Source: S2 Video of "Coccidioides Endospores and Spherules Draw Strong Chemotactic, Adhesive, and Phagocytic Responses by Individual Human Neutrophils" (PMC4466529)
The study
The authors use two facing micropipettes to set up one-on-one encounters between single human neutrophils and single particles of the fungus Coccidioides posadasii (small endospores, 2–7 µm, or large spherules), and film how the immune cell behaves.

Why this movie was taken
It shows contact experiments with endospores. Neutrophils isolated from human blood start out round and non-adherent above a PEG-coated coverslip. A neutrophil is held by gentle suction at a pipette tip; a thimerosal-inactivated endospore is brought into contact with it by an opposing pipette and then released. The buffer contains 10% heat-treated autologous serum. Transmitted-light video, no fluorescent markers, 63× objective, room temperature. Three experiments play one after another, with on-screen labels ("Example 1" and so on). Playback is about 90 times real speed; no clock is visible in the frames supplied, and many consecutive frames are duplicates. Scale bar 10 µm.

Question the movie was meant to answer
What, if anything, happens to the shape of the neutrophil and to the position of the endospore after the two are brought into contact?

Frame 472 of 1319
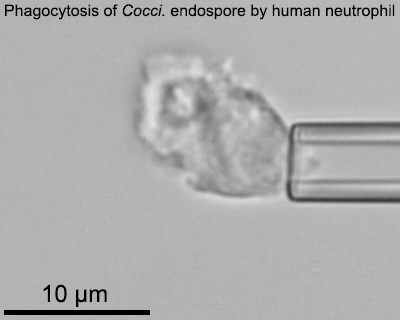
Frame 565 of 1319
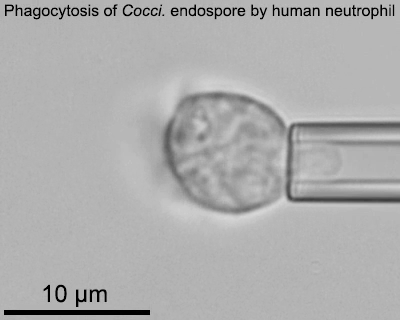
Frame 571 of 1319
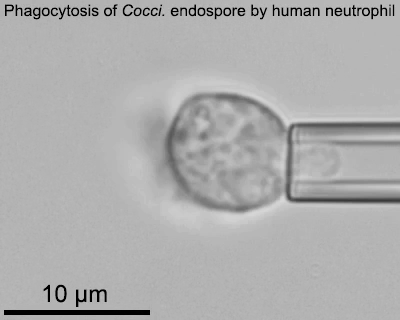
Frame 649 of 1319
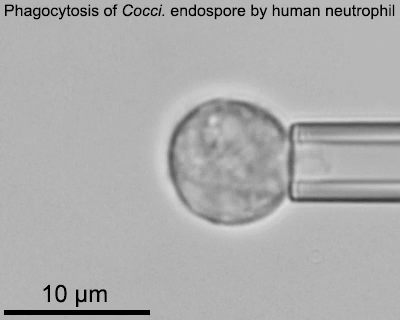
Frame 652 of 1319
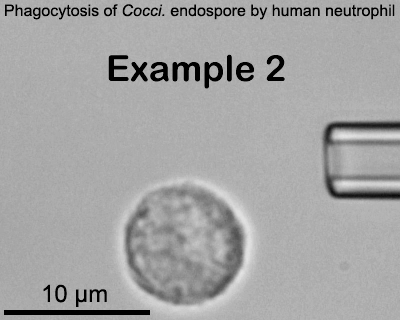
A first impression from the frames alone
The body keeps a sharp, intact-looking edge across the base of the pseudopod, as if the two were separate compartments. Seen: at 414, 828 and 1205 a large ruffled mass sits on the spore while the body beside it stays smooth, with a dark continuous edge facing the pseudopod. In cell 2 (828) that edge is nearly straight. The body shrinks as the pseudopod grows, so material probably passes through. Inference: the pseudopod may be fed through a narrow neck out of this focal plane, or the old cortex may persist under the protrusion and limit entry of granules and nucleus. The notes mention a narrow neck but do not explain the boundary.

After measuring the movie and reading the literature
Neutrophil body keeps its edge beside early pseudopod
In three of three filmed cells, a neutrophil starting to swallow a fungal spore first grows a ruffled arm while the rest of the cell stays round with a sharp edge, and about one and a half to three minutes later arm and body merge; whether anything really closes the base of the arm was not tested.

What cannot be shown comes first. The movie has no marker and no focus series, so whether a cortex or barrier crosses the base of the pseudopod is untested. My edge measurement does not separate the true base from body surface under an overhang.

What is seen: in 3 of 3 cells a ruffled pseudopod grows on the spore while the neighbouring body stays rounded and dark-edged. This lasts about 160 s in cell 1 and about 90 s in cells 2 and 3, with frame timing estimated from Fig 4. Afterwards the outside contrast of the edge facing the pseudopod falls in 3 of 3 cells, while lateral edges stay strong. By inside contrast, the loss goes below the starting value in only 2 of 3; cell 3 does not show it (24, 40, 34). The tracer may also leave the old edge after opening, so the loss is best called clear in cells 1 and 2 and mixed in cell 3.

'Continuous' is contradicted in 2 of 3 cells, where an in-focus neck joins the two parts with the edge weak or broken there. Cell 2, with its flattened edge and no clear neck, goes the other way. A neck-width mask proved unreliable.

The traced body volume falls by about 28%, 11% and 30%, though cell 1's window touches the opening and slightly earlier frames give about 15-17%. Passage into the pseudopod is the likely reason, but neither the pseudopod nor the pipette portion was measured.

The arrangement recurs in 2 of 5 other movies: one cell on a spherule in S3 and some contact-free pseudopods in S1, where others have an open base. So it is not confined to swallowing, nor found in every pseudopod. S4-S6 gave no clear case in sparse views.

The best reading, about 60%, is a narrow-based pseudopod overhanging a body with its own surface. A surviving cortex (22%) and optical overlap (13%) remain open.

The paper describes the pedestal and 'main cell body' and shows the arrangement in Fig 4; Fig 7 outlines the body as a closed ellipse. Fig 8 and others were not opened, and later text was read only by keyword. The nearest paper opened, PMC5614560, already shows neutrophil-like pseudopods as lamellar structures distinct from the cortex-bearing body; the same laboratory reported the pedestal with zymosan. What remains new is modest: a timed edged-then-open sequence in three cells.

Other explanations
1. Old cortex or dense actin sheet persisting across the base, holding back granules, then opening. For: flattened edge in cell 2 (817-832) and S3 (299-305). Against: edge weak at the visible neck in 2 of 3 cells. Needs actin, membrane and granule markers; not testable here. About 22%.
2. Optical overlap or refraction over a wide open connection. For: transmitted light, focus drift, arcs seen through pseudopods in S1 (241, 841). Against: gaps beside the junction, and body narrowing and volume change. Needs a focus series; not available. About 13% as whole cause; refraction surely adds to the line's darkness.
3. Bleb-like membrane detachment. Against: ruffled and spiky from the start in 3 of 3. About 5%.

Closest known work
Nearest opened: PMC5614560 (passages). HL-60 pseudopods are Arp2/3-dependent lamellar sheets and rosettes, largely excluding the utrophin probe that marks body cortex. Same: a ruffled pseudopod structurally distinct from the body. Differs: no spore, no pipette, no timed opening of the base in the passages read.
PMC3551912 (passages): same laboratory, pedestal under zymosan, attributed to weak cytoskeletal membrane anchors; boundary not treated in the passages read.
PMC3029235 (passages): computer model of zymosan push-out; no match for granul, neck, pedestal.
PMC7725310 and PMC4125291: search entries only, not opened.
Granule-poor leukocyte pseudopods are established knowledge; four searches gave no direct match for a barrier or delayed granule entry. Left as new: the timed sequence of edged body, then opening, described in 3 cells.

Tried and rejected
Whole-cell focus change: unlikely, as lateral edges keep contrast in 3 of 3, though focus does drift and jumps at 841. Splice at the openings: no cut; the largest frame difference, at 841, is a focus shift. Neck width by mask: rejected as unreliable. Texture as a granule marker: not used, since ruffles give texture too. Body sizes after opening: not used, since the trace follows internal lines.

